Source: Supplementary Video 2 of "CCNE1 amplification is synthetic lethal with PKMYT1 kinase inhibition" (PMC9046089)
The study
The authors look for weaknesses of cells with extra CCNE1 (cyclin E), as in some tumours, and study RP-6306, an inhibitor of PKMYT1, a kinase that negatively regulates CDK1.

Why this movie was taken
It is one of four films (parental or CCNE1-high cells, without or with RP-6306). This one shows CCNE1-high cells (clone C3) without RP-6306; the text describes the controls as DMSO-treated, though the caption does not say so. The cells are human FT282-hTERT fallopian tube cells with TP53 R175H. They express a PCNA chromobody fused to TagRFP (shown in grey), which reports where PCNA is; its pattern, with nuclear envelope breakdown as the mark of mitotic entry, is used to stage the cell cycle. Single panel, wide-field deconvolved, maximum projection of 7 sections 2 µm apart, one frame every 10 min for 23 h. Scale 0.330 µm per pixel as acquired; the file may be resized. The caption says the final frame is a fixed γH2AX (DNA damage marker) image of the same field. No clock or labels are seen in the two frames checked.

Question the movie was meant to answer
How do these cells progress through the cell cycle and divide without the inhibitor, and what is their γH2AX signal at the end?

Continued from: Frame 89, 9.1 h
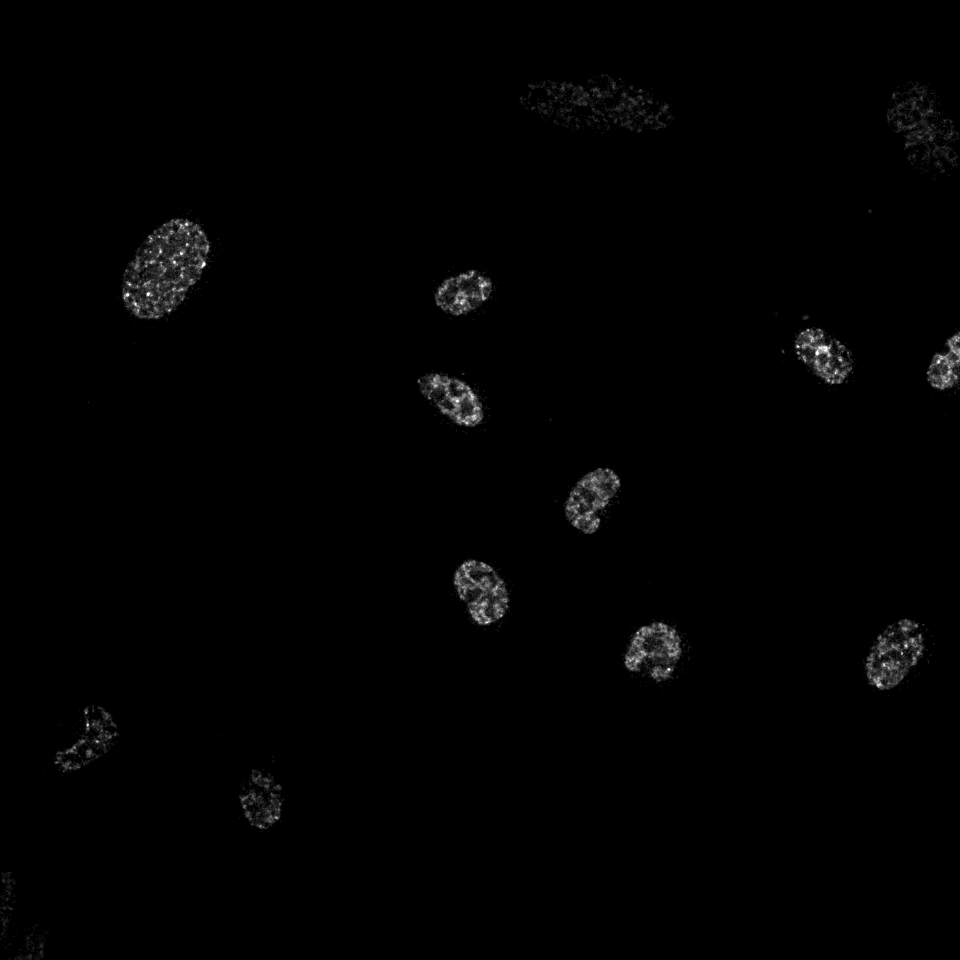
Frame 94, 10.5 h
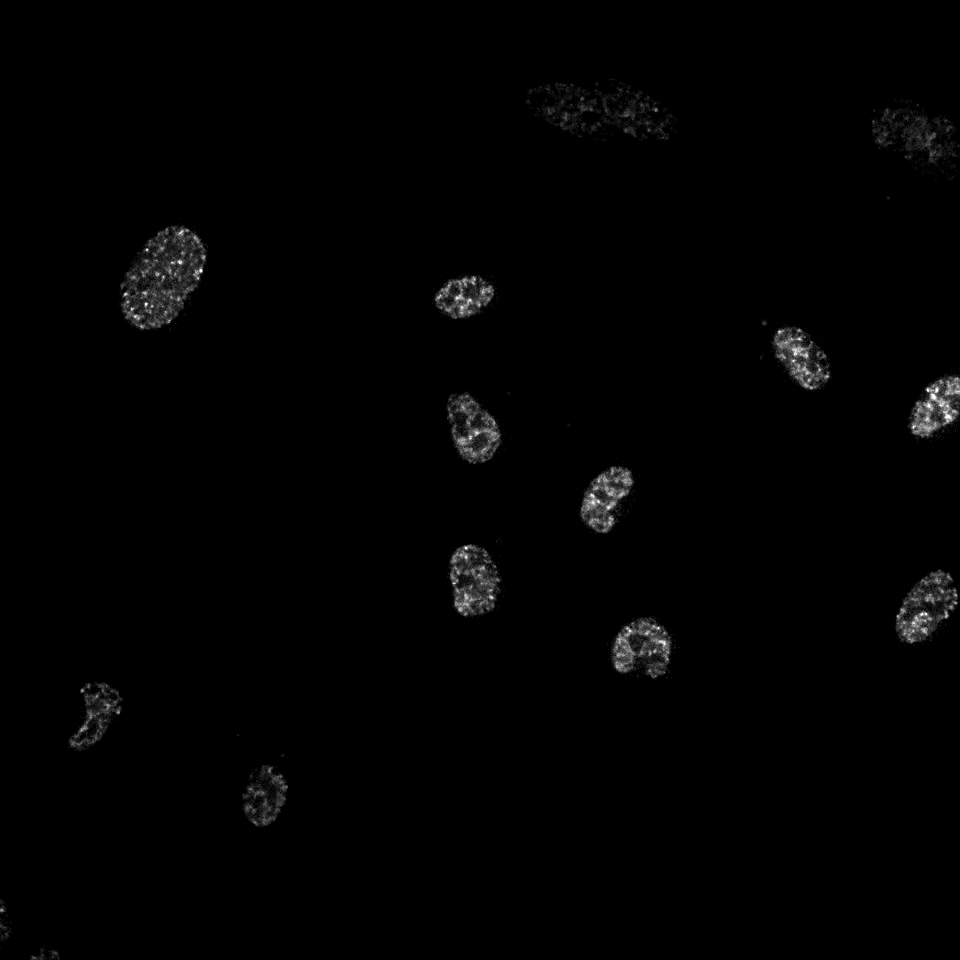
The daughter cells are still copying their DNA, with no envelope breakdown and no nucleus yet showing the smooth PCNA of G2. The central sisters are now about 4.3 h into S phase, near the middle of an ordinary one (about 7 h in HeLa by a similar chromobody, PMC3447815, and 9 h in another human line, PMC5077699).

In several nuclei PCNA traces curved bands along nucleolar borders and the nuclear rim, clearest in the notched nucleus at lower right and its sister near the edge, and in one of the central group. In other mammalian cells this pattern marks mid S, when heterochromatin at these sites replicates, so these cells are probably advancing. The shift is modest, and dark nucleoli alone exaggerate rims.

The bottom cell's two corner patches become small bodies filled with bright spots from about frame 90, roughly 1.5 h after it divided. They are probably daughter nuclei already entering S phase, which supports division over death, though they are nearly out of view. The far-left nucleus keeps its scattered foci without a clear late-S pattern.

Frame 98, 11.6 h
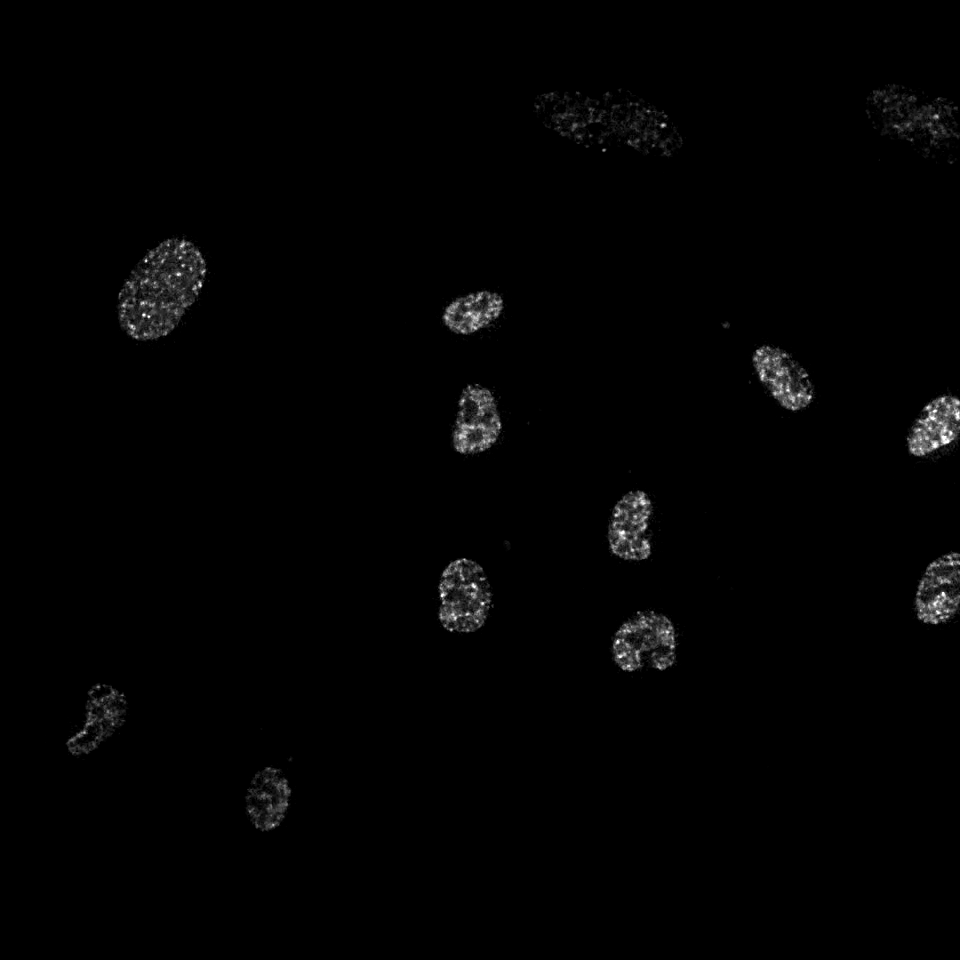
The daughter cells are still copying their DNA; none has broken down its envelope or reached the smooth PCNA of G2. The central sisters, now the oval nucleus and the upper of two notched nuclei, are about 5 h into S phase, so mitosis would not yet be expected.

The replication sites are being reorganised. In the two notched nuclei, the curved PCNA bands break up into more separate spots by frames 97–98, and the upper nucleus at the right edge gathers larger, brighter clumps. This probably reflects progress through mid S, as heterochromatin replicates, but the change is modest and nuclear rotation could contribute.

The far-left nucleus keeps scattered foci on a fairly dim background, with no late-S pattern. The bottom cell's corner bodies leave view by about frame 95, so their fate cannot be followed.

The faint, speckled bodies at the top lie outside the ten tracked daughters. The longer one is a touching pair of sister nuclei, born in a division about 3 h before frame 56, whose two speckled patches moved together by about frame 64. The one in the corner also shows two lobes. Both replicate with little chromobody signal, so their stage is hard to read.

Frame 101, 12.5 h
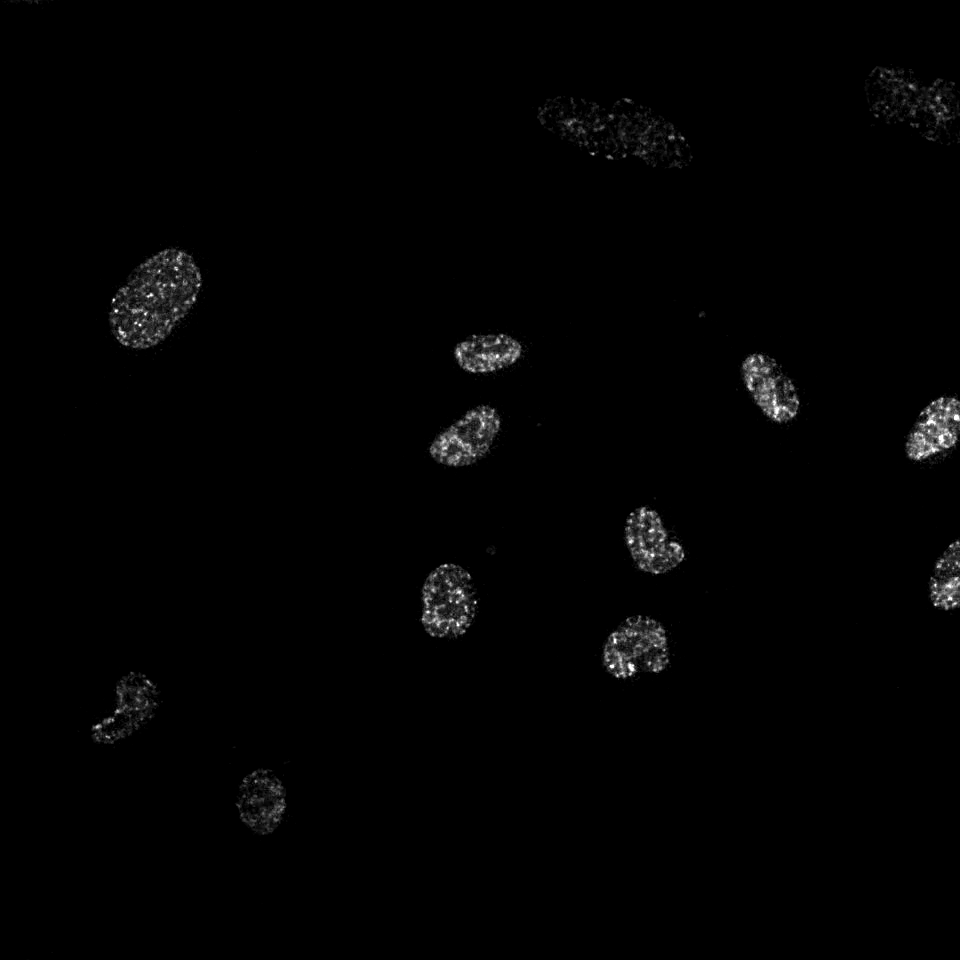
The daughter cells remain in S phase, with no envelope breakdown and no switch to smooth G2 PCNA. The central sisters have now replicated for about 5.5 h, so they are probably past the early stage but not yet due to finish.

Replication sites are consolidating in some nuclei but not others, so the cells are probably advancing at different rates. The lower notched nucleus gathers a few large, bright clumps beside its notch at frames 100–101, and the oval nucleus to its left shows more separate spots; the oval one resembles a move toward later S, while one local cluster is weak evidence in the other. The lower of the top central pair keeps PCNA looped around a nucleolus, closer to a mid-S pattern.

The upper notched nucleus pushes out a small hooked lobe that stays attached, probably bent by cytoskeletal forces; its PCNA foci persist, so replication continues through the deformation. The far-left nucleus keeps its scattered foci, still with no clear end to S phase.

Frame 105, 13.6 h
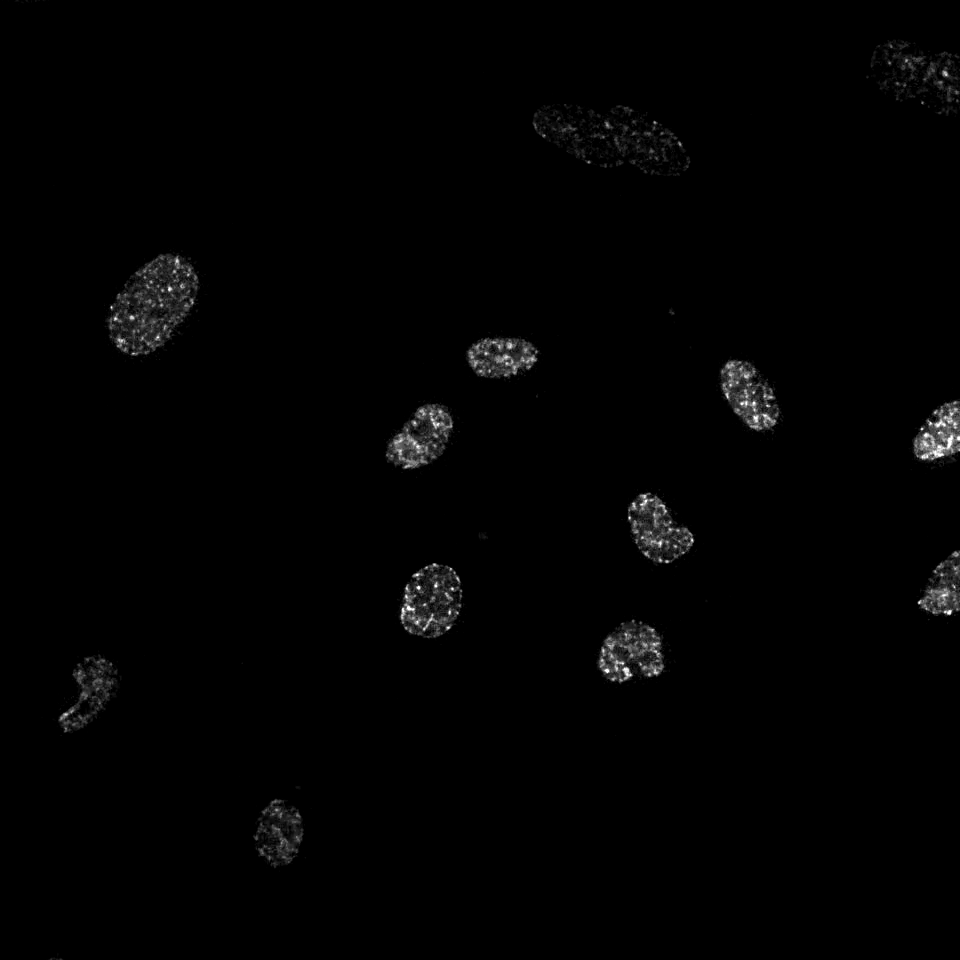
The daughter cells are still replicating, and none enters mitosis; the central sisters have now been in S phase for about 6.2 h. That is not unusual for human cells, so nothing here yet shows that cyclin E has slowed replication.

The clearest advance is in the oval nucleus left of the notched pair. Its PCNA leaves a dim interior and collects into discrete spots and short bars, many along the nuclear rim, by frames 103–105. This resembles mid to late S, when peripheral heterochromatin replicates. The lower notched nucleus keeps its bright clumps beside the notch, while the lower nucleus of the top central pair loses its clear nucleolar loop to irregular clusters, so cells remain out of step.

The upper notched nucleus opens its hooked lobe into a broad, continuous bulge, so the hook relaxed and no micronucleus pinched off. The far-left nucleus still holds scattered foci.

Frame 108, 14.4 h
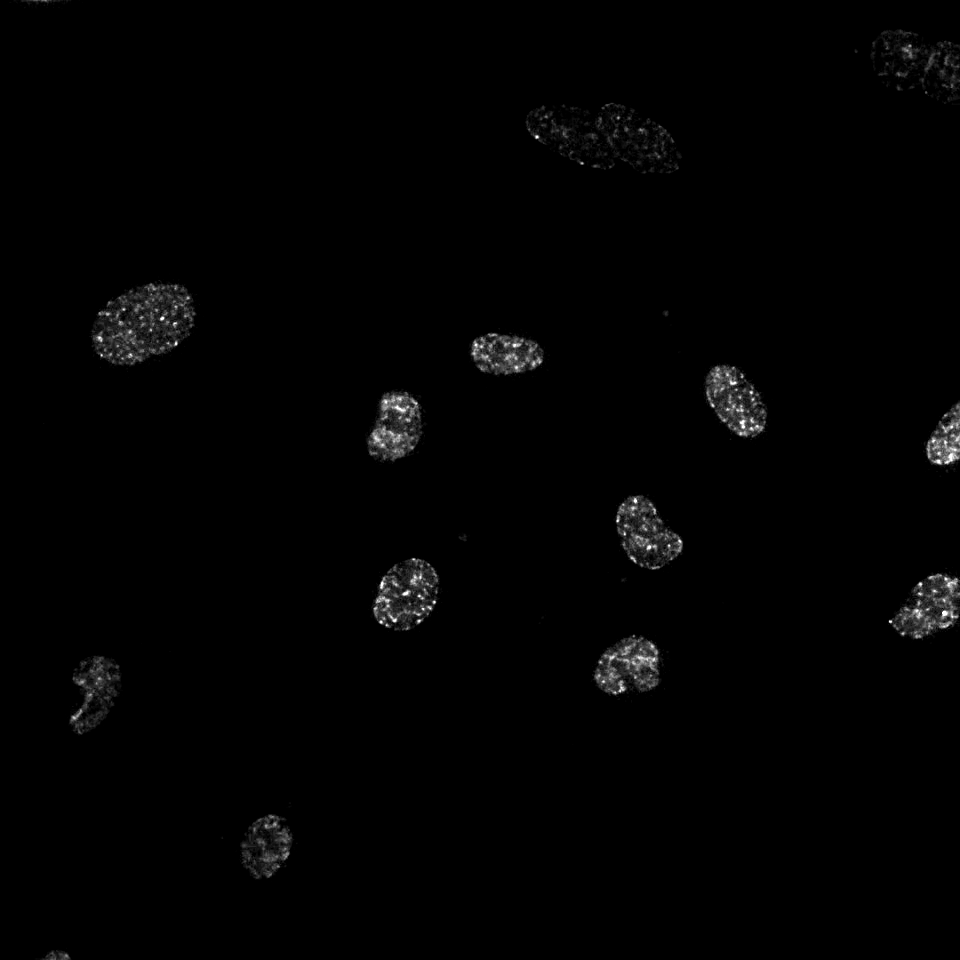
All ten daughter cells are still replicating, and none breaks down its envelope or shows the smooth PCNA of G2. The central sisters are now about 6.7 h into S phase, so the short G1 is followed by an S phase of at least ordinary length, with mitosis still held off.

Replication sites keep turning over inside nuclei that otherwise change little. The oval nucleus left of the notched pair keeps its rim spots but gains bright interior spots and short bars by frames 107–108, probably as clamps unload from finished domains and load at new ones. In the lower notched nucleus, the clumps beside the notch lose prominence while PCNA forms a thin band across the middle, perhaps along a fold or nucleolar border, so those clumps were a passing cluster rather than entry into late S.

The far-left nucleus turns but keeps its fine scattered foci. The elongated faint body at the top now shows a clear border between its two touching nuclei. A small nuclear edge enters view at the bottom, possibly a daughter of the bottom cell, but its identity is uncertain.

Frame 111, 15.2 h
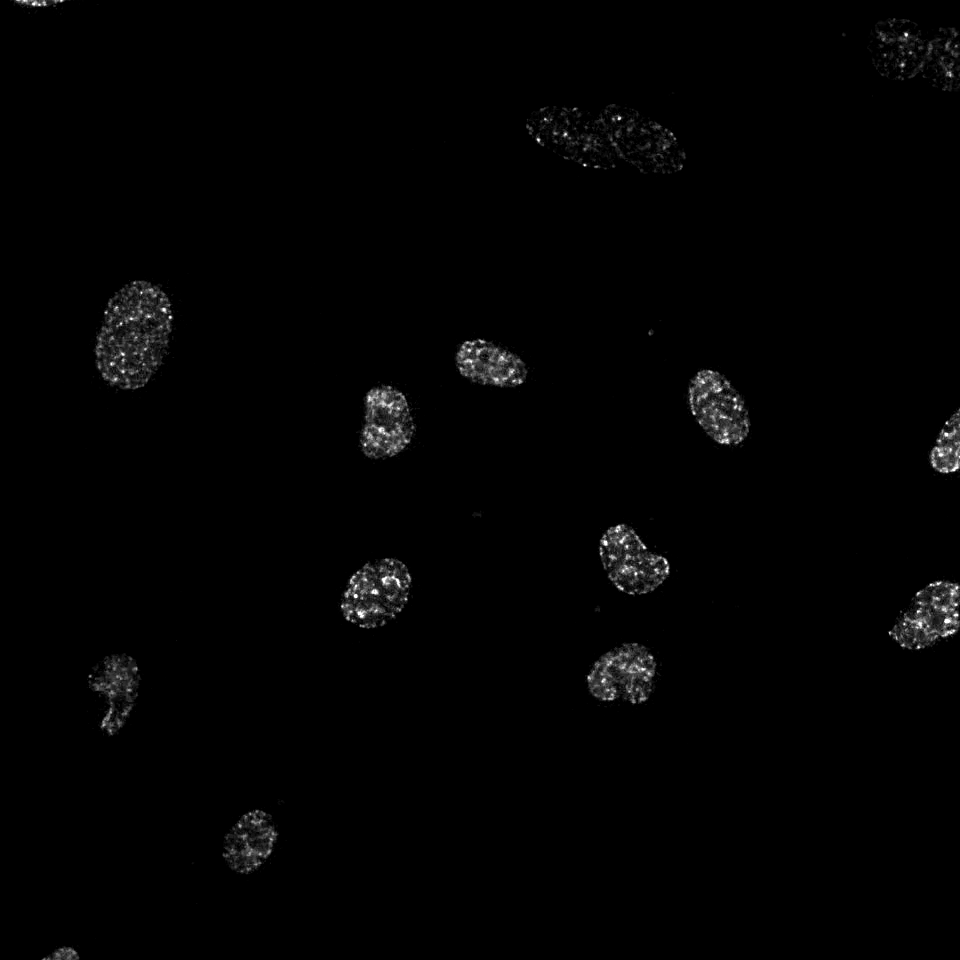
The daughter cells remain in S phase, with no envelope breakdown and no smooth G2 PCNA; the central sisters have now been replicating for about 7.2 h. The oval nucleus left of the notched pair still looks the most advanced. Its scattered spots and bars give way to fewer, larger clumps, and by frames 110–111 PCNA forms a bright hook in the interior, probably around part of a nucleolus or a heterochromatin block. This supports mid to late S, when clamps concentrate on the remaining compact domains.

The upper notched nucleus, its sister, also gains brighter spots inside and along its rim, perhaps starting the same shift. The lower one loses its thin middle band to scattered foci by frame 110, so the band was a passing replication pattern or a fold seen at one angle.

The far-left nucleus turns upright but keeps fine foci, now 18 h into the recording. The two faint touching nuclei at the top show several brighter spots by frame 111, so they are replicating too, though the weak signal prevents reliable staging.

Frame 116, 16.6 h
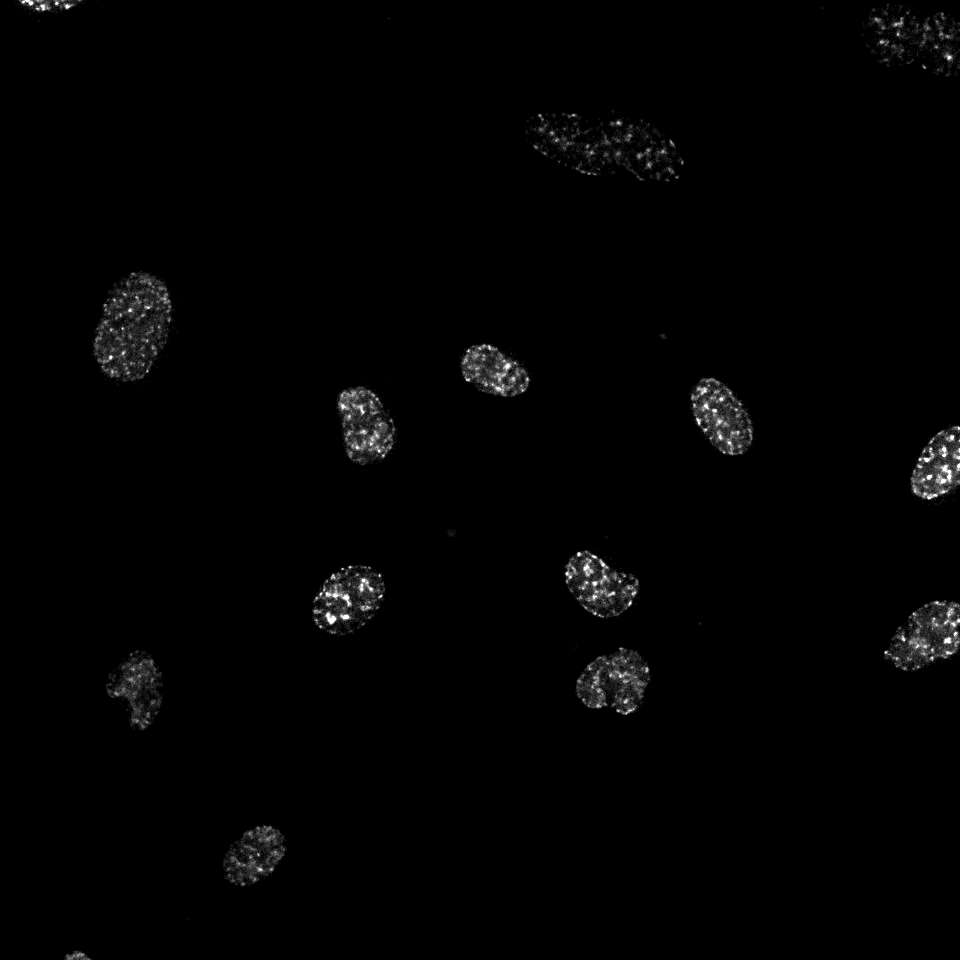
The cells are moving further toward late S phase, but at different rates, and none has broken down its envelope or reached smooth G2 PCNA. The central sisters have now been replicating for about 8 h.

The oval nucleus left of the notched pair stays furthest ahead. Its PCNA hook breaks up and bright clumps grow and persist at frames 113–116 on a darkening interior, as expected when clamps crowd onto the last large heterochromatin domains. The upper notched nucleus, its sister, and the nucleus at the upper right edge also gather fewer, larger clumps, strengthening the view that they are following it. The lower notched nucleus and the lower-left daughters keep finer foci, probably at an earlier stage.

The bent lower-left nucleus draws its hooked tail back into a broader shape, another reversible deformation. The two faint touching pairs at the top gain more distinct spots, supporting replication there. The far-left nucleus keeps its fine foci, 19 h into the recording.

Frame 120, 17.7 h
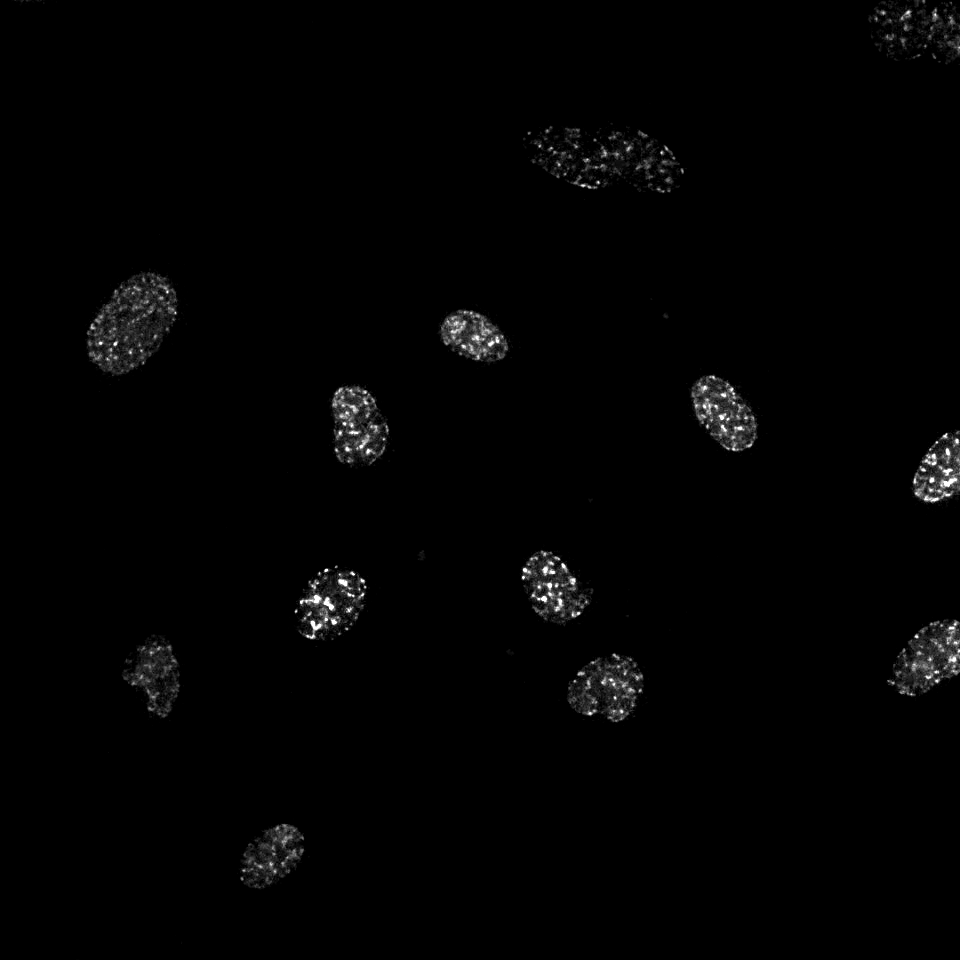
The daughter cells keep moving toward late S phase, and more of them now show it, yet none breaks down its envelope or reaches smooth G2 PCNA. The central sisters have replicated for about 8.7 h, and mitosis is still held off while clamps remain on DNA.

The oval nucleus left of the notched pair keeps its large clumps on a still darker interior, as expected if most of the genome is copied and PCNA remains on the last heterochromatin domains. Its sister, the upper notched nucleus, clearly follows: from frame 118 its foci merge or are replaced by fewer, brighter spots, while its side lobe dims, perhaps because that region has finished or is thinner. The left nucleus of the top central pair gains distinct spots and short bars. The lower notched nucleus shows a few more separate spots but keeps mostly fine foci.

The lower-left daughters also lag with weaker, finer foci. The far-left nucleus keeps its fine pattern nearly 20 h into the recording, so its S phase is exceptionally long or stalled.

